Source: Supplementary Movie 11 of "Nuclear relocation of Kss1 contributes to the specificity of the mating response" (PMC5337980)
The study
The author tags Kss1, a kinase activated by mating pheromone, with a yellow fluorescent protein in living Saccharomyces cerevisiae (W303), and measures its nuclear to cytoplasmic ratio in normal growth and after pheromone, in wild-type and mutant cells.

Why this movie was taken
It shows cells lacking the transcription factor Ste12 (ste12∆), to test whether this protein matters for where Kss1 is found. Three panels show the same field: left, brightfield; middle (cyan), a CFP-tagged histone (Hta2) marking nuclei; right (yellow), Kss1-YFP (mCitrine), displayed at intensity range 100-400. Widefield epifluorescence, 40X oil objective, 30 °C, cells settled on a coated well. Mating pheromone (α-factor, 1 µM final) is added at time 0. The printed clock runs from -3 to +14 min over 18 frames, so about 1 min apart. No scale bar is visible in the frames seen.

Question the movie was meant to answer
Without Ste12, how is Kss1 distributed between nucleus and cytoplasm before pheromone, and does this change after it is added?

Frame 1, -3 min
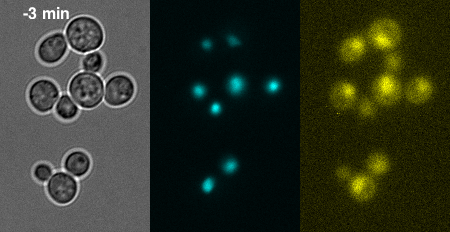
These yeast carry the mating pathway, in which α-factor binding to its receptor releases Gβγ and drives a kinase relay, Ste11 to Ste7 to the MAP kinases Fus3 and Kss1. Earlier work showed that inactive Kss1 binds Ste12 together with the Dig repressors and restrains its transcription, and that phosphorylation relieves this restraint. Ste12 could therefore act as a nuclear anchor for Kss1. Deleting it tests whether Kss1 still accumulates in the nucleus, and whether pheromone can still shift it.

Three minutes before pheromone, the cells are growing vegetatively: they are round to oval, without mating projections. Two small bodies lack Hta2 signal and are probably buds that have not yet received a nucleus, while a third small cell has its own compact nucleus.

Kss1 occupies both compartments, but it is not evenly spread. In most of the larger cells it is brightest where Hta2 marks the nucleus, so some nuclear enrichment appears to persist without Ste12, presumably through other binding partners or import. Dimmer cytoplasmic areas are probably vacuoles that exclude Kss1, and widefield blur limits judgement of the nuclear excess. Whether Ste12 loss has weakened retention cannot be told without wild-type cells.

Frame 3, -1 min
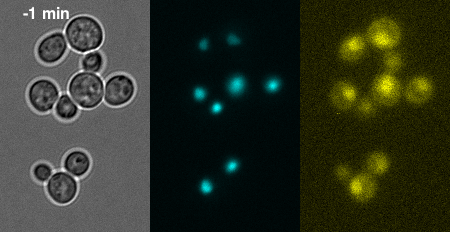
The Kss1 distribution holds steady in these unstimulated ste12∆ cells. Over two minutes, Kss1-YFP shows no consistent shift between nucleus and cytoplasm, and the cells keep their shapes. This gives a baseline for judging the pheromone response. It does not mean that individual molecules stay put: photobleaching work showed that the related MAP kinase Fus3 shuttles rapidly, and Kss1 may likewise be held at a balance of import, export and binding.

Several nuclei move slightly within their cells, probably through microtubule forces and cytoplasmic motion. In the left cell of the middle group and the large cell of the lower group, the Kss1 peak shifts along with Hta2. This strengthens the earlier reading that the peak is nuclear Kss1 rather than simply thicker cytoplasm. Hta2 becomes sharper in the other large lower cell, most likely because its nucleus moved closer to focus rather than because its chromatin condensed.

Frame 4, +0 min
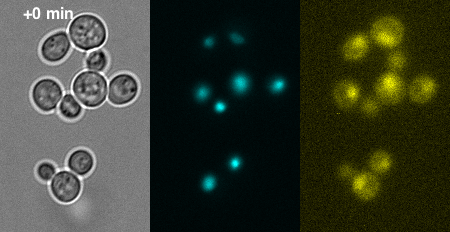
Pheromone arrives at about this time, but the cells do not yet visibly redistribute Kss1. In the left cell of the middle group and the large lower cell, Kss1-YFP still peaks over the Hta2-marked nucleus, with dimmer signal in the surrounding cytoplasm. No cell has changed shape. The whole field has shifted together, probably because the well was disturbed during addition, so this is not cell movement.

In other work on yeast, Gβγ is released within seconds of α-factor binding, and MAP kinase phosphorylation follows within minutes. The relay may therefore be starting here, but neither marker reports kinase activity, and the frame may even precede full mixing. The steady Kss1 pattern serves best as the last baseline point.

Hta2 looks softer in the left middle cell and sharper in the right lower one, most likely because the nuclei sit at different heights relative to focus, not because chromatin is responding.

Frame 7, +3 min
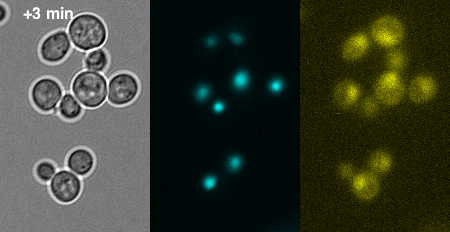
Three minutes into pheromone, these ste12∆ cells still hold Kss1 in much the same balance between nucleus and cytoplasm. Kss1-YFP remains brightest over Hta2 in the large lower cell and in the left and central cells of the middle group. The clearest change is in the central cell: its nucleus shifts toward the cell edge facing the bud and the Kss1 peak follows, but the peak dims by about 15% while Hta2 there stays sharp. Most of its nuclear pool remains, so this is a partial loss or a nuclear rearrangement, not dispersal.

Losing Ste12 should leave the kinase relay able to run, since Ste12 acts downstream of it. However, other work shows that Ste12 also sustains basal expression of several pathway genes, so signalling here may be weaker. In the same study's wild-type movie, nuclear enrichment drops by about a quarter over these three minutes, so the near-steady average here suggests that the remaining Kss1 pool is mostly not held by pheromone-sensitive anchors, or that the response is small or slow.

Hta2 has softened in the right lower cell after sharpening earlier, which supports focal drift of the nucleus rather than chromatin change.

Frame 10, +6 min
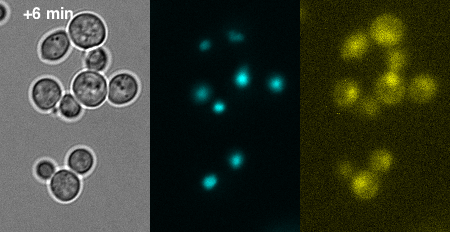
These ste12∆ cells mostly keep their nuclear Kss1 pool six minutes into pheromone, while several go on with division or growth. In the central cell, the Hta2-marked nucleus changes from oval to teardrop, tapering toward the adjoining bud that lacks a nucleus. This is probably the nucleus entering the bud neck, pulled by cytoplasmic microtubules and perhaps by early spindle elongation. The faint tip of chromatin now reaches the neck, but the body of the bud is still without it.

Two cells also start to grow outward. A tiny body appears between the left middle cell and its small nucleated neighbour, clear from about +4, and the free end of the upper left cell sharpens to a point by +6. These are probably emerging buds, though an early mating projection is possible for the second.

In other work, pheromone arrests cells in G1, so a cell already past Start can finish mitosis. Ste12 also supports expression of the arrest factor Far1, but a few cells cannot tell us whether arrest is impaired.

Kss1-YFP stays concentrated over the central nucleus as it nears the neck. In the upper left cell, the nucleus and its Kss1 peak move together away from the neighbouring cell, toward the side with the new point. The other cells lose little nuclear Kss1, which weakens the case for a large, delayed response.

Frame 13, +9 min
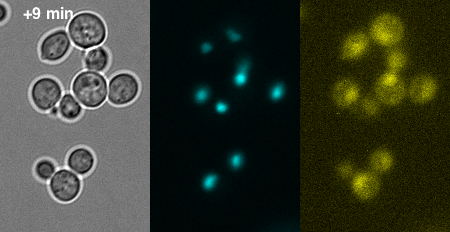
The central cell now carries chromatin into its bud, so mitosis is proceeding in pheromone. Its Hta2 signal lengthens from a teardrop into a bright body in the mother with a fainter extension through the neck into the bud, most of the stretch coming in the first two minutes. This fits early anaphase, with spindle elongation probably stretching the nucleus. The bud portion may be faint because it holds less chromatin so far or lies out of focus. Two separate masses are not yet resolved.

Kss1-YFP still peaks over the mother portion. Budding yeast divide without dismantling the nuclear envelope, so a nuclear Kss1 pool can persist through mitosis. The bud also brightens in Kss1, and the half next to the neck gains most, where the chromatin is entering. Part of the nuclear Kss1 pool is therefore probably travelling in with the nucleus, although no sharp nuclear peak stands out in the bud.

The two young outgrowths keep growing: the tiny body enlarges, and the upper left cell's point becomes more distinct, which fits continuing bud growth better than debris.

Elsewhere, the nuclear-to-cytoplasmic pattern largely holds nine minutes into pheromone, with at most a small, gradual fall. The right cell's nucleus shifts within its cell and its modest Kss1 peak moves with it.

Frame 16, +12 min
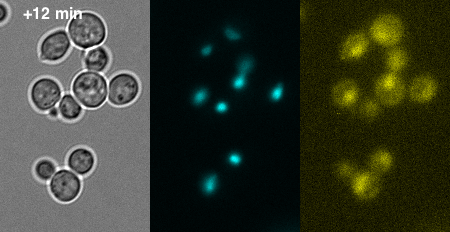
The dividing cell moves more chromatin into its bud, so anaphase continues twelve minutes into pheromone. The faint Hta2 extension seen earlier becomes a broader lobe inside the bud, still joined through the neck to the brighter, compact mass in the mother. Spindle elongation is probably driving this, and the persisting link suggests that nuclear division is not complete. The bud lobe's dimness may still reflect focus rather than less DNA.

Kss1-YFP stays concentrated over the mother mass. The bud holds its raised Kss1 level and gains slightly more, as expected if nuclear Kss1 keeps arriving with the chromatin, but a separate nuclear peak there remains hard to resolve.

The upper left cell's outgrowth is now a small nub, and the tiny body beside the left cell is larger, so both sites are still growing. The right cell's nucleus becomes more tapered toward one side, perhaps pulled by cytoplasmic microtubules, but no bud or mating projection is visible there.

Elsewhere Kss1 keeps its nuclear peaks, notably in the left and large lower cells. Without Ste12, these cells therefore still show no large pheromone-induced redistribution, though a modest average fall in nuclear enrichment is likely.

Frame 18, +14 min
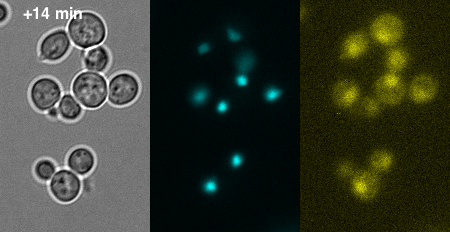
The dividing cell's two chromatin masses are becoming distinct. The Hta2 link through the neck fades over two minutes, leaving a compact round mass in the mother and a broad, dim one in the bud. This fits later anaphase, though the bud mass has blurred, so defocus could be hiding a remaining bridge. The mother mass sits close to the neck instead of retreating to the far pole, so the spindle may not be fully extended, or may be tilted. Kss1-YFP follows the mother mass, and the bud as a whole is now clearly brighter in Kss1 than before chromatin entered, without a sharp peak of its own.

In the right cell, the nuclear taper swings to a new direction, which suits shifting microtubule pull better than a fixed growth site. The upper left cell keeps its small nub and the tiny body beside the left cell persists; both are more likely young buds than mating projections.

By the last time point, Kss1 keeps its nuclear peaks, including in the left and large lower cells. Average nuclear enrichment has slipped by only about 8% from its starting level, unevenly between cells. In the study's wild-type movie, enrichment starts higher and falls by about a fifth in the same period. Ste12 is therefore not Kss1's only route to nuclear enrichment, but it probably adds retention that pheromone normally releases.

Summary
In the mating pathway, α-factor drives a kinase relay that activates Fus3 and Kss1. Ste12, with its Dig repressors, could hold inactive Kss1 in the nucleus, and these cells lack it. From -3 to 0 min, Kss1-YFP occupied both compartments but peaked over Hta2 in most larger cells, so import or other partners probably sustain a nuclear pool. Pheromone arrived at about 0 min. Through +14 min these peaks persisted. Nuclear enrichment slipped on average by about 8 to 10%, gradually and unevenly: several cells lost some, while the two nucleated lower cells ended near or slightly above their starting level.

Meanwhile the central cell divided: its nucleus tapered to the neck by +6, chromatin extended into the bud by +9, and a largely separate dim mass lay in the bud by +14. Its mother nucleus kept a Kss1 peak throughout, though a dimmer one. The bud's Kss1 signal rose by about a third, starting on the neck side as chromatin entered, so nuclear Kss1 probably arrived with the nucleus; bud growth or focus may contribute. Two further outgrowths began at about +4 to +6 and kept growing.

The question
The movie answers the main part. Without Ste12, Kss1 is present in both compartments with moderate nuclear enrichment before pheromone, clearest in the left, central and large lower cells, and after pheromone there is no large, shared redistribution; Kss1 peaks move with nuclei rather than dispersing. Ste12 is therefore not essential for nuclear enrichment. Comparison with the study's other movies gives this meaning. Five wild-type cells start with a higher nuclear-to-cytoplasmic ratio (about 3.7, against 2.6 here) and drop by about a quarter between +1 and +3. Cells without the scaffold Ste5 do not drop, so imaging alone does not cause the fall. Ste12 thus probably strengthens nuclear retention and enables most of the pheromone-induced release. Widefield blur, focus and few cells limit the exact ratios, the two strains' cells overlap, and nothing here independently confirms pathway activation in ste12∆ cells.

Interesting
First, a tiny body appears between the left middle cell and its small neighbour from about +4 and roughly doubles in area between +6 and +14, while the upper left cell grows a point by +6 and a nub by +12. Steady growth argues against debris. They are probably new buds, from cells already past Start or arresting poorly with little Far1. In other work on pheromone-treated yeast, the polarity adaptor Ste50 marks projection sites from about 10 min, before the cell polarizes (PMC9767377), so outgrowths this early fit buds better. Confidence is moderate. Longer imaging with a septin marker and Whi5 would test this.

Second, the small nucleated cell has bright, compact Hta2 but dim Kss1, and its central brightening is no stronger than in the nearby bud that lacks a nucleus, so thickness alone could explain it. Newborn daughters may hold less nuclear Kss1, or the cell may simply be thin. Confidence is low. Confocal ratios across daughter ages, with a free fluorescent protein control, would separate these.

Third, the mother's nuclear Kss1 peak survives chromatin segregation while the bud gains Kss1, suggesting that retention continues through mitosis and the pool is shared between the two nuclei. Confidence is moderate in the pattern, low in the mechanism. Photobleaching during anaphase, with dig1∆ dig2∆ or import mutants, could distinguish binding from transport.

